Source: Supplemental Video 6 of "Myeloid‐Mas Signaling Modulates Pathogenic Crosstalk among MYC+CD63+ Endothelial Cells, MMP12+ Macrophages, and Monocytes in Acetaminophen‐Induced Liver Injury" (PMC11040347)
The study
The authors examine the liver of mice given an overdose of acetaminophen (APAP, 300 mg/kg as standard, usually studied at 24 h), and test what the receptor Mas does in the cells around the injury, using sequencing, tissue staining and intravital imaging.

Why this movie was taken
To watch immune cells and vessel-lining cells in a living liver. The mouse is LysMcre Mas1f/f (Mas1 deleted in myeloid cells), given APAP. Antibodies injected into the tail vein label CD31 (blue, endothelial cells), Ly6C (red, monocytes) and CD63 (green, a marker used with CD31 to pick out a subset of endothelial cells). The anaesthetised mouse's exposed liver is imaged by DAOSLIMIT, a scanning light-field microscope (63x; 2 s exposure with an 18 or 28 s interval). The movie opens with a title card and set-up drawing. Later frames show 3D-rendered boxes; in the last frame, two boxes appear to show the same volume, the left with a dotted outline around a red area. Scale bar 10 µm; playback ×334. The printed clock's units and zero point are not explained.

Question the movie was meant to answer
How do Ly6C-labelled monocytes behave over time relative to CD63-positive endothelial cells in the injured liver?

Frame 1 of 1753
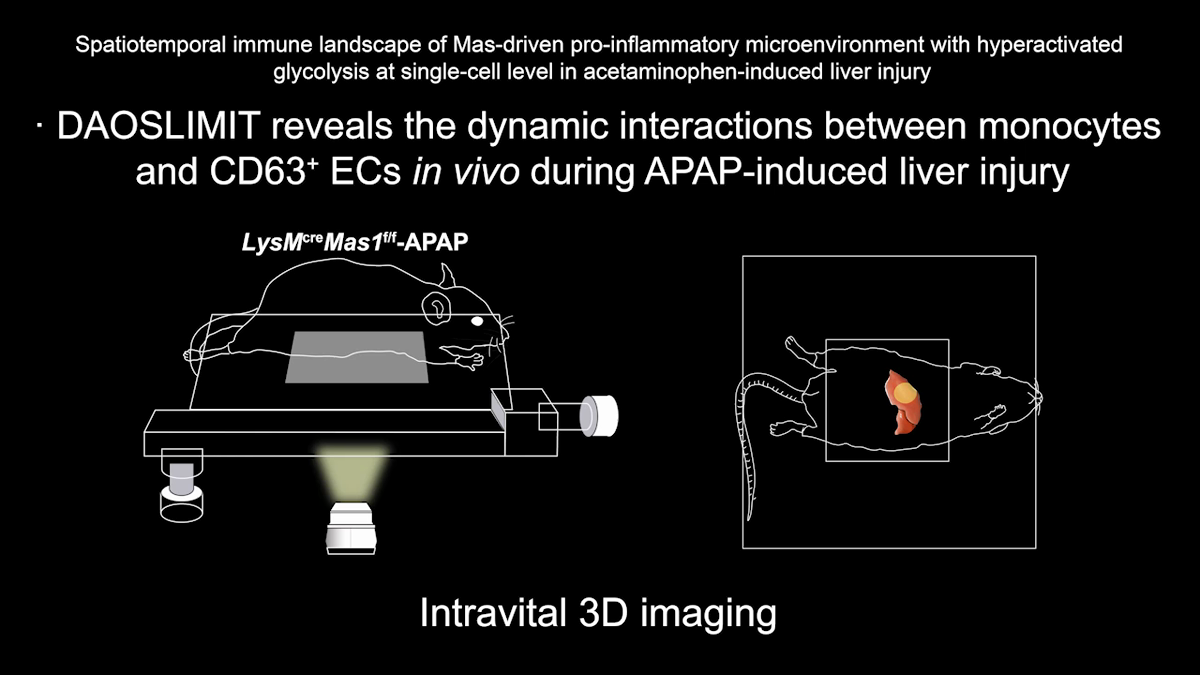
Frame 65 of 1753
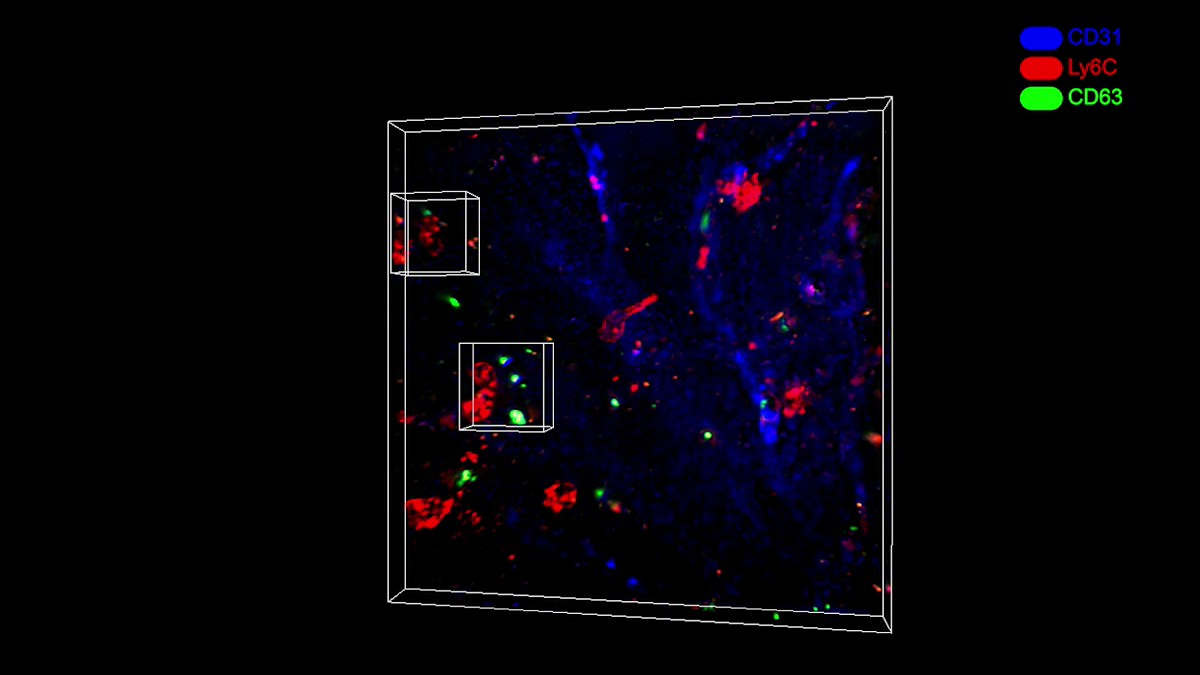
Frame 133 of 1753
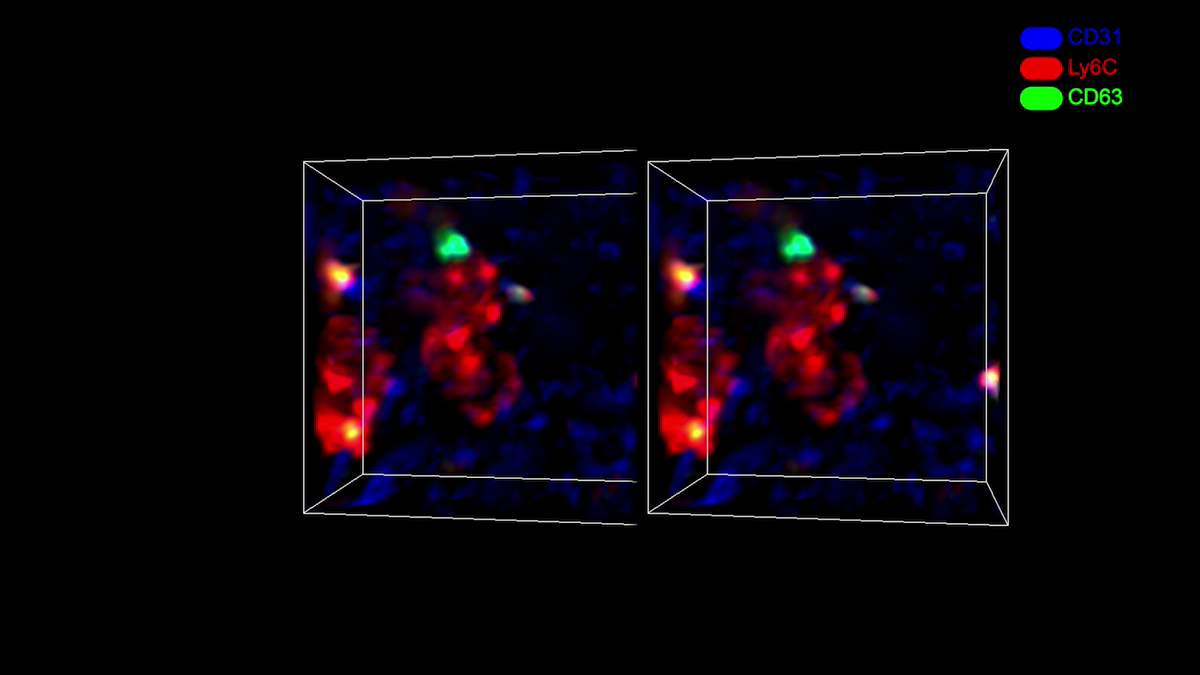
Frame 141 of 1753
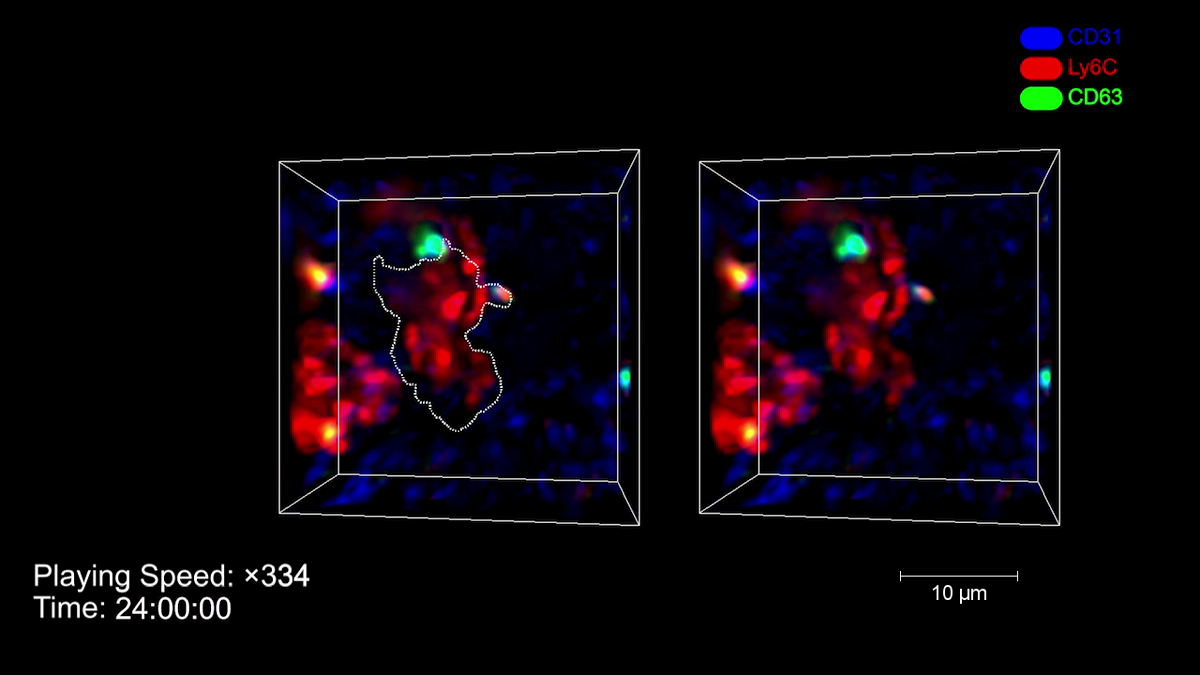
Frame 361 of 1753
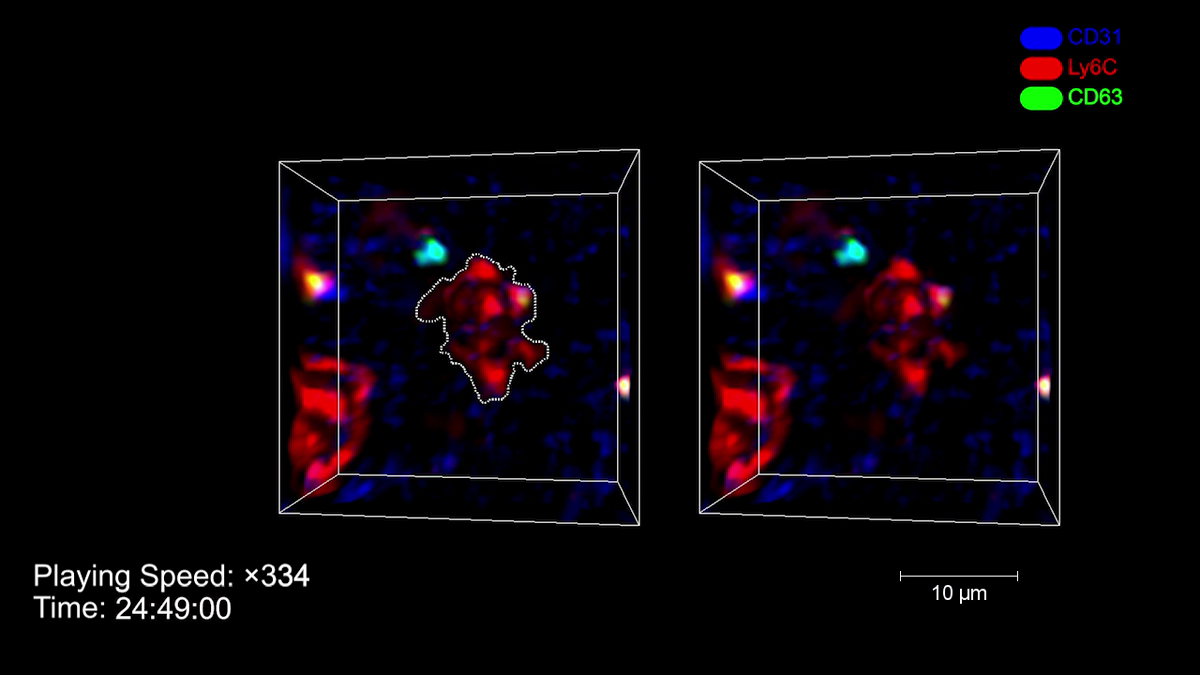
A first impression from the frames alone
The monocyte's small CD63 'foothold' appears to shift about 2 µm as the cell re-engages it, and stays shifted after the cell leaves. Seen: from 24:00 to 24:24 the smaller spot keeps nearly the same offset from the large CD63 site. By 24:35 it lies about 2 µm farther away (by-eye estimate against the scale bar), and it keeps the new offset to 26:38, after the cell has let go. Over the same period the two edge spots keep their offsets from the large site to within a few tenths of a µm, so tissue drift, zoom or a shared shift does not explain it. The spot also changes from a small oblique ellipse to a rounder bead. The move falls in the window when the monocyte returns to it (about 24:26). This qualifies the notes, which treat the spot as fixed. Inference: the monocyte may have pushed or dragged a movable object, such as a loosely held platelet, vesicle or cell fragment, or a flexible piece of endothelial membrane. It could also have covered the first spot and brought a second one. A movable spot is weaker evidence for an anchored endothelial cell. It would also mean that leukocyte force rearranges CD63-positive material on the wall.

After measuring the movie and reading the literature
A wall-side speck shifts near a monocyte
In one living, injured mouse liver, one small CD63-labelled speck moved about 2 micrometres over about five minutes as a nearby immune cell came back to it and then stayed there, but the move began before the cell visibly touched it, so a push is not proven.

What counts against a push comes first. In one event, in one spot, beside one monocyte, the speck had already gone about 1.0 of 2.1 µm by frame 253, when the nearest resolved cell edge, with the speck's halo masked, was still 2.5-3.3 µm away. No second movie (0 of 2) and no other region (0 of 1) repeats a contact-linked step. Raw depth and a platelet marker are not available.

The pixels are as the first reader described. The small CD63-positive speck ends 2.1-2.3 µm farther from the large CD63 site. Two other landmarks give the same step, while the large site hardly moves against the right-edge spot. Green and blue both carry it, noise is about 0.08 µm, and no shared drift jump falls on it. The offset remains after the cell leaves, less about 0.4 µm.

The reader's account of the earlier period needs correction. The speck was also displaced outward, by up to about 1.3 µm, during the first contact and drifted back afterwards; part of that return falls on a drift jump. Offset and cell distance are associated, rho about -0.67 with circular-shift p 0.036 before the step, weaker but present later; one variant gives p 0.067. This is association, not cause.

Is it one object? Only one green peak is found through frames 232-289, and the old position fades as the new one brightens. Yet between frames 250 and 253 green jumps to saturation, the long axis turns, and the speck looks two-part, magenta on the left and white on the right. A second object joining the first remains possible, at about 0.3.

Other CD63 spots give a mixed picture. Region 2's larger spots hold within half a micrometre, and the contacted spot in Video 7 shows no sustained step. In Video 5, two CD63 bodies called endothelial cells close from about 24 to 9 µm, largely before the monocyte arrives. So the label alone does not prove an anchored cell, and movement does not require contact. The red channel also switches off inside bright spots, so colour is weak evidence of identity.

The paper does not report this; Fig. S22A shows stills of the region without measuring the speck, and Figs 1H and 6 do not show it. Leukocyte forces on endothelium and mobile particles in sinusoids are known. What is seen is a real shift of one visible speck. What moved it, and what it is, are untested. Raw 3D tracks with CD41 staining would decide.

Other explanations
1. Arrival or joining of a second, brighter object that replaces the first as the centroid (0.3). For: green jump, rotation, magenta and white parts at frames 253-256; blue remains at the old position to frame 256 (131) while green there is already 0. Against: one green peak throughout 232-289 and intermediate positions. My peak test cannot separate objects closer than its blur.
2. Passive or flow-driven movement, contact coincidental (0.2). For: movement leads resolved contact; Video 5 bodies move before contact. Against: offset-distance association.
3. Axial change or local deformation in an oblique rendering (0.12). For: green brightness cycles about every 85-90 frames with the drift sawtooth. Against: later cycles bring no comparable step. Depth of the landmarks is unknown.
4. Red bleed into the centroid (<0.05). Green and blue carry the step and it remains after release.
5. Whole-volume drift, zoom or splice (<0.03). Excluded by three landmarks.

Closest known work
Nearest opened: PMC8039384, a review of leukocyte forces on endothelium: tangential and burrowing forces, nucleus displacing endothelial fibres. Same: leukocyte force moving wall material. Differs: mostly in vitro and during transmigration. Left as new, if the push were shown: a lasting 2 µm shift of one CD63/CD31-bright speck in injured liver.
PMC10897202 (opened): in liver sinusoids most large vesicles sit on endothelium and some move along it. Same: small mobile luminal objects. Differs: endotoxemia, no monocyte push in the passages read.
PMC8485030 (opened): patrolling monocytes seek and remove microparticles. Differs: no displacement in the passages read.
Abstract only: PMC7176690 (platelet CLEC-2 in APAP injury), PMC11251984 (neutrophil migrasomes).
Nine searches did not return the same event.

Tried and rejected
Shared drift, zoom, splice: rejected by three landmarks and jump timing. Red bleed: rejected by blue and green. My first contact-distance measure was unsafe, because it counted the spot's own red halo as cell at frame 250; the masked version replaced it and went against contact-first timing. Two-object test: one green peak in frames 232-289, but 10 of 249 sampled frames elsewhere show more than one, so it does not settle the matter.
Controls. Region 2: three spots referred to the middle one (top, bottom, left) vary by 0.25-0.48 µm in x and y (5th-95th percentile), left spot tracked in only 150 of 250 frames; a faint green speck shifts about 0.8 µm in y as a red bead arrives after frame 1300, not counted. Video 7: contact spot stays within about 8 px of its neighbour in x (44 px = 10 µm), under 2 µm, no sustained step. Video 5: CD63 pair from 101 to 37 px (about 24 to 9 µm), 101 to 69 px by frame 551; right landmark lost after about frame 600, so later offsets to it ignored.
Colour as identity: red in bright spots flips between about 17 and 245 with a hole in the core, a display or overflow artefact.

